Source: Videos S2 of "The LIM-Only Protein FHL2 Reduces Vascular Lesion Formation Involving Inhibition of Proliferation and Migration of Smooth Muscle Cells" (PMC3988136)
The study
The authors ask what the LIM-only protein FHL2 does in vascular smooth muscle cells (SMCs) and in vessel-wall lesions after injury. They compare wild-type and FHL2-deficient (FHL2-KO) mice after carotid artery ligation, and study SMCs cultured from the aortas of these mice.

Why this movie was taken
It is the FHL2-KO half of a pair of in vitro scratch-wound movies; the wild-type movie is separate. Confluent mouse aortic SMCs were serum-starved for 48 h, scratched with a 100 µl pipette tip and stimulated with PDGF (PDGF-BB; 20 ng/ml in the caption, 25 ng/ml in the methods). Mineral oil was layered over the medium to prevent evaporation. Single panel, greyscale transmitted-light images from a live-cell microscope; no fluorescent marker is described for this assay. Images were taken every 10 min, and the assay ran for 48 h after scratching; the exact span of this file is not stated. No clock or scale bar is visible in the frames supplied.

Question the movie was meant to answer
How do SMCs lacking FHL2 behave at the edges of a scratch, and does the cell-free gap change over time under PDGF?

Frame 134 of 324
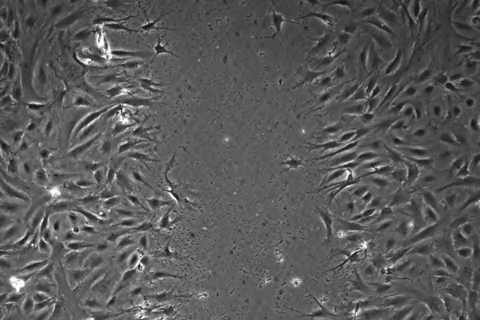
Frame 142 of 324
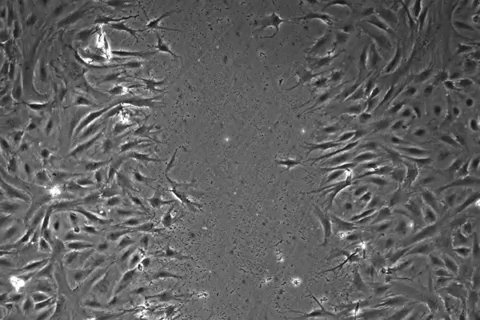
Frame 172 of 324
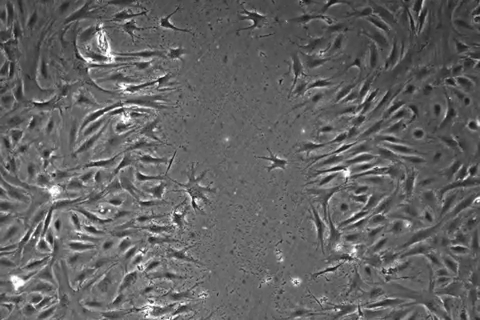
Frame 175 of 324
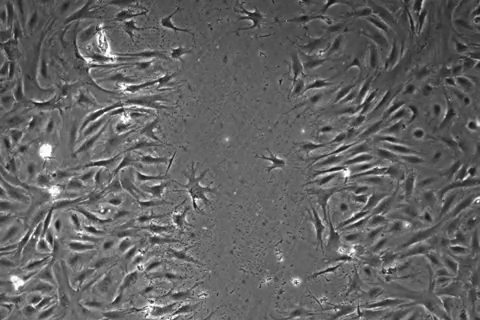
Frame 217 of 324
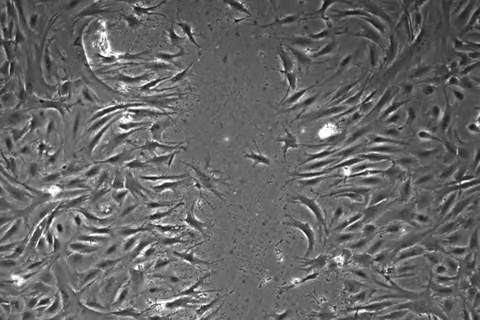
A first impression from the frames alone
The leader's long side arm appears to be left behind as a separate needle-like body that persists for hours. Until about frame 142 a long thin arm runs from the branched leader along the wound. From about frame 148-157 the leader body has moved on, and a straight dark needle lies alone where the arm was, keeping nearly the same place and orientation to about frame 222 (about 6-7 h at 10 min per distinct image). It could be a severed cytoplasmic fragment produced when rear release failed, which would bear on adhesion turnover without FHL2. It could equally be a slender neighbouring cell that was touching the leader all along.

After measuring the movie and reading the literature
A crawling muscle cell leaves an arm behind
At the edge of a scratch, one smooth muscle cell lacking FHL2 moved away from a long side arm on a thin thread that snapped, and the needle-shaped piece, with no nucleus visible in unlabelled images, stayed put for about 4 more hours until a neighbouring cell covered it.

A crawling cell must let go of its old anchorages. In this film of FHL2-deficient aortic muscle cells, one leader appears to have left an old side arm on the dish. This is one event, in one cell, in one of two movies.

Two tests stand against or outside the reading. No nuclear or membrane label exists, so whether the piece lacks a nucleus, and whether membrane was cut, cannot be tested. And a path test of whether arm and cell body were one object was negative at frames 66-86 and 102-125, though positive at 94, 98 and 130-139. A bright optical halo lies there for part of that time, so the failure is not decisive, but a slender separate cell is more likely than I first thought, about 20%.

By eye, the leader begins as one large round cell and the arm emerges from its margin from about frames 51-60; I saw no arriving cell and no division. From about frame 139 the leader turns into the gap. The outer arm stays put, narrows and darkens; its area falls from 62 to 31 square pixels by frame 174 and then holds. A static speck shows no drift.

The first reader took the needle to be alone at frames 148-157. It was not. A thread still joined it to the leader. Its weakest point stayed at +1 to +5 grey levels through frame 172, then fell to -5 to -13 in all nine images tested from 175, inside or below the range of empty background, -7 to +1. The leader's stub then faded. With 194 distinct images in about 32 hours, the needle stood for about 4 hours after the break before a neighbour merged with it at frame 217; it was gone by about 255. Covered, fused and engulfed cannot be told apart.

The needle is thinner than two slender nucleated cells at four thresholds. At frame 142, before thinning, its size was within their range, so this proxy is suggestive only.

I put a stranded side process at about 70%. The link to FHL2 or adhesion turnover is untested: the wild-type film has one tail that leaves a faint thread, but those cells barely moved, and my automated count was not specific.

The paper reports closure speed only. Breakage of a thin rear link, leaving a fragment for hours, is already described in infected endothelial cells (PMC4063953). What is new is only the setting.

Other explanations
1) Slender separate cell that touched the leader and let go, about 20% (raised). For: arm and body not joined above null at 66-86 and 102-125, bright halo between them, needle in the control size range at 142, small central bulge later. Against: no cell seen arriving or dividing, it emerges from the leader's lamella, no motility for about 7 h in PDGF while neighbours move, thinner than both nucleated controls after 157. A nuclear label would decide. 
2) Piece not free: joined below resolution, or passed to the neighbour near x160,y177, about 8%. For: faint line from the foot to that neighbour at 182-206. Against: leader stub fades and path contrast stays at null. 
3) Debris, plate scratch, drift or focus artefact, about 1%: static speck still, object comes from a live arm and later vanishes. 
4) Migrasome or retractosome, about 1%: reviewed sizes 0.5-3 um and 50-250 nm; the needle is nearly as long as a lone slender cell here (24 px against 23-27 px for one control).

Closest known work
Nearest: PMC4063953 (opened). In infected endothelial cells with disturbed rear detachment, cells elongate, 'the thin connection between a given cell body and the attached rear broke', and the fragment left behind crawls for a few hours and then halts. Same: thin link breaks, fragment lasts hours. Differs: bacterial effector, endothelial cells, repeated loss, motile fragments; here one side arm of an uninfected muscle cell, immobile throughout. 
PMC7842913 (opened): that fragmentation traced to excess stress fibres through GEF-H1/RhoA. 
PMC11473597 (opened): migrasomes and retractosomes left on retraction fibres, sometimes engulfed; far smaller. 
Not opened, title or abstract only: PMC3522597, PMC3808352, PMC10431918, PMC2583050. 
What is left as new: only the setting, one uninfected FHL2-deficient aortic muscle cell at a scratch under PDGF. No report of that was met in 10 open-access searches, which does not show absence in print.

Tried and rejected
Automated search for stationary needles (first attempt, a check, printed nothing): it found the known needle (17 images, frames 140-169) but also 39 other KO tracks and 9 WT tracks, unverified and many in the cell sheet, so no count or genotype rate is claimed. Second smaller pinch-off of the leader's lower process (x203,y199, frames 215-257): ambiguous with another cell, not counted. Straight-line tether profile: confounded, replaced by the path test with nulls. Tracking past frame 215: merges with a neighbour. Size in um: no scale bar. Three other margin regions: no second clear needle.

